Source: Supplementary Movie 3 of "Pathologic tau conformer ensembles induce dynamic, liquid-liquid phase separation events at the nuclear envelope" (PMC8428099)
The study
The authors expose cultured human reporter cells to brain extracts from aged mice, with or without disease-associated tau, and use live imaging to follow what the cells' own fluorescent tau does.

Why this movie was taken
It is the control for movies of cells given extract from aged tau-transgenic (TgTau P301L) mice. The cells are HEK293-derived and stably express 4RD-YFP, the four-repeat microtubule-binding region of human tau carrying two disease mutations, fused to YFP. Here they received an S1 brain fraction from aged non-transgenic mice, containing no seed-competent tau, delivered with a lipid reagent. Single panel, confocal, shown in greyscale; brightness is presumed to be tau-YFP, as no other marker is mentioned. The printed clock runs from 00:00 to 05:00 (hours:minutes). The caption gives 5 min per frame for 60 frames, but this file has 31 frames, so about 10 min apart. Scale bar 10 µm.

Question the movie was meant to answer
How is the tau reporter distributed within and between cells after control extract, and does this change over 5 h?

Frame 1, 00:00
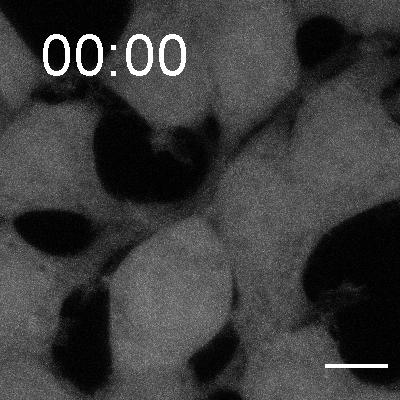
These HEK293-derived cells make a soluble tau fragment, 4RD-YFP, that works as a sensor for misfolded tau. The fragment keeps the repeat region that binds microtubules and also forms the core of tau filaments, and its two mutations make it readier to aggregate. In related work, such cells show no focal signal until tau-containing brain extract templates the dispersed monomers into bright inclusions (PMC7244472). The lipid reagent helps extract material get past the membrane. Because this extract comes from non-transgenic mice, the movie tests whether brain material, lipid and imaging alone can disturb the reporter.

At this point the tau appears soluble: each cell carries a smooth, grainy haze of tau-YFP, with no distinct puncta, fibres or nuclear inclusions, and the graininess is mostly detector noise. Broad, slightly brighter zones inside several cells are probably nuclei, so the fragment, roughly 40 kDa and small enough to pass nuclear pores slowly, is not kept out of them. No microtubule pattern is resolved, so much of the fragment is probably unbound.

The cells form a nearly confluent sheet, broken by tau-free gaps into which a few faint protrusions reach. One smooth-edged, rounded cell is brighter than most, probably through higher expression; rounding for mitosis is possible but unproven. The clock need not start at extract addition: the related work washed extract off after 6 h and imaged at 6 days.

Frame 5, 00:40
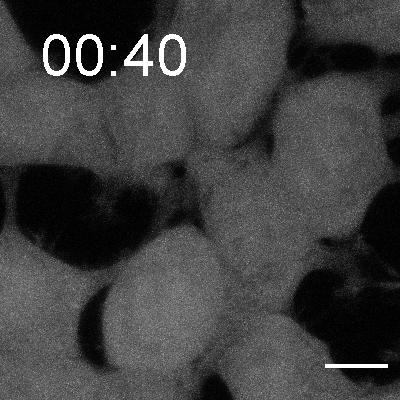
The cells are crawling and rearranging their contacts while their tau stays soluble. No inclusion, fibre or bright nuclear spot appears in 40 min, and tau-YFP remains an even haze at similar brightness. So brain material and lipid have not produced visible aggregation. How long the cells had already been exposed is not shown, so the clock alone cannot say whether this is early.

One very faint speck, hinted at by 00:10 and clearer at 00:30, sits inside the cell to the left of the rounded one, near their cleft. It is far too weak to call an inclusion.

The clearest movement is between two neighbours in the upper part of the sheet. The gap between them narrows by 00:10 and is only a thin cleft by 00:20, while a tau-free space enlarges beneath them. Their border almost vanishes at 00:30 but is faintly visible again at 00:40, which favours close apposition over fusion. Actin-driven protrusion and cell-cell adhesion probably pull them together.

Thin, ruffle-like protrusions change shape in the gaps within 10 min. They carry faint tau-YFP, as expected of a diffusible protein in thin cytoplasm. The brighter cell becomes more egg-shaped but does not divide, so mitosis gains no support.

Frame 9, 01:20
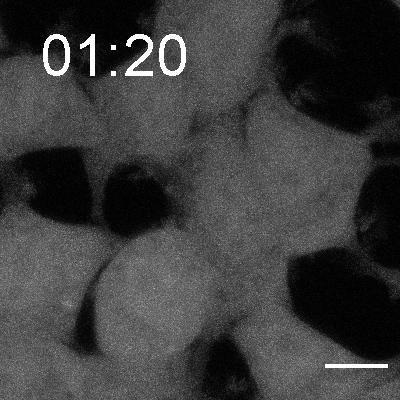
The cells keep remodelling their contacts while nearly all their tau-YFP stays dispersed. In the tau-free space above the rounded cell, a neighbour pushes out a ruffled protrusion that grows over 00:50-01:10. By 01:20 a smooth, narrow bridge spans the gap and splits it in two. Actin polymerisation probably drove the ruffle and adhesion on contact steadied it. The bridge's faint tau-YFP fits soluble protein filling thin cytoplasm, and does not show transfer between cells.

At the upper right, cells draw apart: a small gap at 01:00 is a wide space by 01:10, and the cell below it becomes lower and more angular. The rounded cell still does not divide.

The faint speck in the cell beside the rounded one, near their cleft, persists from 00:50 to 01:20, so it is unlikely to be noise. It could be a small tau cluster, a membrane fold or an autofluorescent vesicle. It stays only about a fifth brighter than the cytoplasm around it and does not grow, whereas a templated inclusion should recruit soluble tau.

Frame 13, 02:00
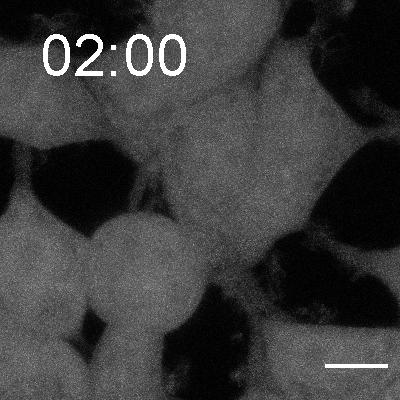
The brighter cell is rounding up while tau-YFP stays soluble in all cells two hours into the recording, so no inclusions are visible. The cleft between this cell and its left neighbour closes to a slit by 01:30 and to direct contact by 01:50, leaving a small tau-free pocket below. The cell is then almost circular, about 20 µm across, probably because cortical tension rises, but it does not divide. Its tau-YFP dims by several per cent as it rounds, the opposite of what greater thickness would give. Swelling and mixing of nuclear and cytoplasmic tau on entry to mitosis could do this, but neither is shown.

The faint speck in the left neighbour is lost at 01:30, plain again at 01:40 and at most marginal by 01:50-02:00. It probably moves through the focal plane, and it has not grown, which argues against a tau inclusion.

The bridge above the rounded cell shifts sideways as one gap widens and the other shrinks, leaving fine strands by 02:00 that could be retraction fibres or thin folds. At the lower right, two cells lose their broad contact, leaving dim, thin cytoplasm between them. Ruffles there move from one margin to another within 10-20 min, consistent with fast actin turnover in living, motile cells.

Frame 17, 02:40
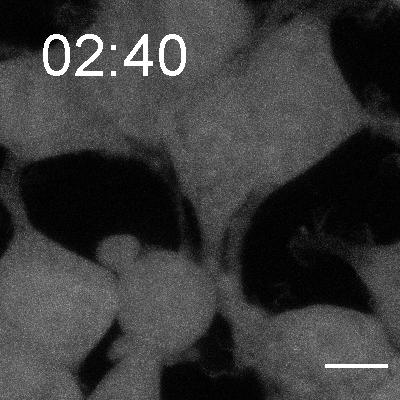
The rounded cell is now blebbing and has probably begun to divide. It stays nearly circular, about 20 µm across, until 02:30, then within 10 min pushes out a smooth bleb about 7 µm wide on its upper side and a smaller one low on its flank. Its main body shrinks to about 17 µm. If both outlines cut near-spherical bodies, close to half the volume has left the plane, far more than the blebs could hold. A daughter separating above or below the focal plane would explain this, though a shift in focus would also shrink the outline. In other work, anaphase cells lose actomyosin cortex at their poles as a contractile ring forms (PMC8490981), and the blebs probably bulge where the cortex is weak. At least 40 min of rounding beforehand fits mitosis. No furrow or chromosomes are visible, and early apoptosis or stress could look similar. The larger bleb is about as bright as the cell, as expected of soluble tau-YFP flowing in, not of an aggregate.

The large neighbour tapers to a narrow neck as the spaces beside it widen, leaving curved strands. The thin bridge between two gaps to its right breaks between 02:30 and 02:40, leaving a spiky stub, probably because tension beat adhesion. No inclusions appear.

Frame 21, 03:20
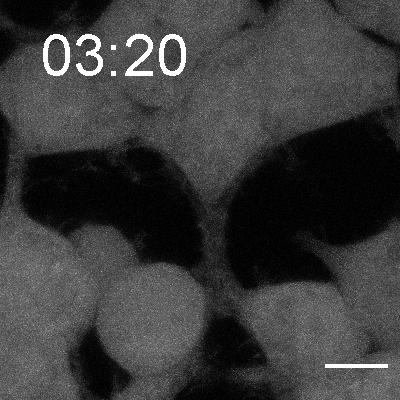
The rounded cell has probably divided: it now stays smaller, and a second rounded body has appeared beside it. Its outline is about 18 µm across from 02:50 to 03:20, against 20 µm before, with smooth, even tau-YFP. The blebs are gone by 02:50, and where the upper one stood lies a fuzzy-edged body about 13 µm wide, much larger than that bleb. By 03:00 it is sharper, separated from the rounded cell by a dark border, and wedged against the left neighbour; its free edge ruffles at 03:10. It is dimmer than either cell, as expected if only its margin reaches the focal plane. A sister cell coming into the plane fits best, with the furrow missed between frames or out of plane; a lobe of the neighbour is possible. The intact, unfragmented outline makes apoptosis less likely.

The large neighbour's neck thins to a dim strip as its cytoplasm is probably drawn into the main body above. At the upper right, cells close the wide gap to a thin cleft between 03:00 and 03:10, reversing their earlier separation. Ruffles come and go nearby. Tau remains diffuse; a faint bright patch in the left neighbour is too weak to be an inclusion.

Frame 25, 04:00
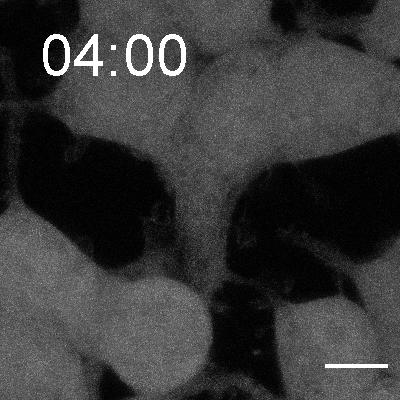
The rounded cell and its probable sister settle against each other and the left neighbour while their tau-YFP stays soluble. At 03:30 small knobs roughen both, including a low bleb on the rounded cell; late blebbing in a pair fits the end of division. By 03:40-03:50 the sister no longer bulges into the space above. It remains a slightly dimmer wedge between the left neighbour and the rounded cell, whose left edge is a faint step in brightness through 04:00. Adhesion and respreading probably flatten the pair into the sheet. The weak border does not prove fusion, and a retracting lobe of the neighbour is still possible.

The large neighbour's neck thickens and brightens by 04:00, so its thinning was reversible, probably as tau-containing cytoplasm flowed back into it. Nearby, the lower-right cell pulls away and the space beside the rounded cell enlarges. At the upper left, a cell retracts into a point by 03:40, leaving thin tethers.

No cell forms a persistent inclusion. One speck at 04:00 lies in a tau-free space and is not evidence of intracellular seeding.

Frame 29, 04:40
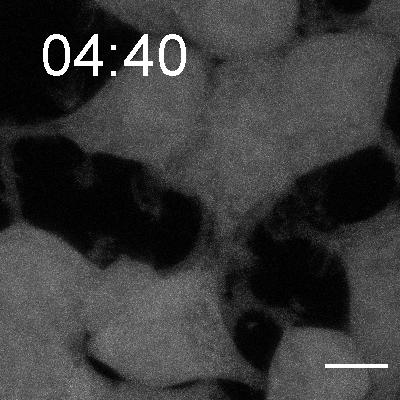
The rounded cell is respreading. Its free edge starts to flatten into a corner at 04:10, it turns angular from 04:20, and by 04:40 it is a broad, polygonal cell reaching along the large neighbour's base. Cortical tension has probably relaxed while new adhesions flatten it. Its main body keeps about the same tau-YFP brightness, still slightly above its neighbours', and only the thin spreading margin is dim. So its brightness reflects mainly its tau-YFP content, not its rounded shape. Rounding, blebbing, a lasting loss of size and respreading fit mitosis and mitotic exit best, but no furrow was seen, so a temporary contraction remains possible. The recovery argues further against apoptosis.

In the space to the right of the large neighbour's neck, the right-hand cell's tongue persists, ruffles appear around it at 04:30, and by 04:40 thin cytoplasm joins the two cells and splits the space. Actin-driven protrusion followed by adhesion is the likely cause. At the upper left, cells withdraw and their tau-free space widens.

Tau-YFP stays diffuse in every cell. A speck seen in the small pocket from 04:20 to 04:40 lies outside bright cytoplasm, so it is probably debris or a membrane fragment rather than a seeded inclusion.

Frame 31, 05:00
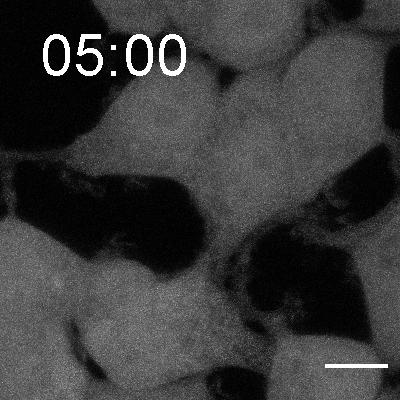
The rounded cell completes its respreading, and after 5 h the tau-YFP is still dispersed in every cell. The cell extends a thin, dim skirt toward its lower-right neighbour, shrinking the pocket between them at 04:50 and leaving a slit by 05:00. The speck seen there is gone by 04:50, and no bright inclusion appears in the cytoplasm that fills the space, which supports debris or membrane over seeded tau. On its other side, a second lobe bulges beside the left neighbour and may be the sister, though no clear border separates it from the cell. In the left neighbour, one weak speck stands out at 05:00, about as faint as the earlier one there.

The upper-left cell shifts down into the gap beneath it as the space behind it grows, while a small gap opens where it meets its neighbours above. Its nucleus shows as a slightly brighter zone around darker spots, probably nucleoli. The contact beside the large neighbour's neck firms from diffuse thin cytoplasm into a distinct band, probably as adhesions hold and actin reorganises. Ruffles still turn over within 10 min.

Control extract, lipid and imaging therefore left these cells motile without visible tau aggregation. One optical plane cannot exclude tiny oligomers, out-of-plane inclusions or later seeding.

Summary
These HEK293-derived cells keep 4RD-YFP as a soluble pool that a tau seed could, in other work, template into bright inclusions (PMC7244472). After control extract that conversion is not seen: tau-YFP is an even haze at 00:00 and still is at 05:00. A speck in one cell, about a fifth brighter than its cytoplasm, comes and goes (00:30 to 01:40) without growing; similarly weak spots recur there around 03:00 and at 05:00. Another speck (04:00 to 04:40) lies outside bright cytoplasm.

The cells themselves stay active. They exchange contacts throughout, probably through actin-driven protrusion, adhesion and tension: a bridge spans a gap at 01:20, another breaks between 02:30 and 02:40, and the large neighbour's neck thins by 03:20, then refills by 04:00. One brighter cell probably divides. It is circular and 20 µm across by 02:00, blebs and shrinks to about 17 µm at 02:40, stays near 18 µm with a second body beside it from 02:50, blebs again at 03:30 and respreads from 04:10 to 05:00. Its soluble tau-YFP fills bleb and flattened body alike. The furrow was not seen, so a temporary contraction remains possible; its recovery argues against apoptosis.

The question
The tau reporter is diffuse within cells, without resolved fibres or persistent inclusions. Nuclei are not excluded and appear slightly brighter than cytoplasm, and this does not change over 5 h (00:00, 01:20, 02:40, 04:00, 05:00). Between cells, brightness differs modestly, mainly from cell to cell and probably through expression, since the brighter cell dims as it rounds; bridges contain faint tau-YFP, but no transfer can be shown because every cell makes the reporter. The movie answers clearly for visible aggregation in this field and period, and partly overall. In the paper's TgTau movies of the same reporter, large inclusions are already present at 00:00, so the clock does not start at seeding there and the contrast with this control is strong. One plane of a few cells cannot exclude oligomers, out-of-plane inclusions or later seeding, and the movie cannot show that extract entered these cells.

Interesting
1. One cell rounds, blebs, becomes lastingly smaller and respreads (02:00-05:00), while a dimmer body with a border appears at 03:00, probably a daughter. I am confident of the shape changes and fairly confident of division; a neighbour's lobe and a focus shift are the alternatives. A DNA marker, z-stacks and 1-2 min intervals would decide; vehicle-only and lipid-only controls would test whether treatment alters it.

2. Tau-YFP shows no microtubule pattern, and nuclei look roughly 10% brighter than cytoplasm, with darker probable nucleoli, suggesting a largely unbound fragment that enters nuclei. Confidence is moderate, since noise could hide fine fibres and thinner cytoplasm could exaggerate the difference. Nuclear and tubulin markers, with FRAP of tau-YFP, would measure location and mobility.

3. The large neighbour's neck thins and refills (02:40-04:00), while wide gaps close and reopen. Reversible cytoplasmic flow under changing adhesion and tension is plausible; the reversal is clear, the mechanism is a guess. Membrane and actin markers with mild myosin II inhibition would test it, and untreated cells would show whether it is normal.

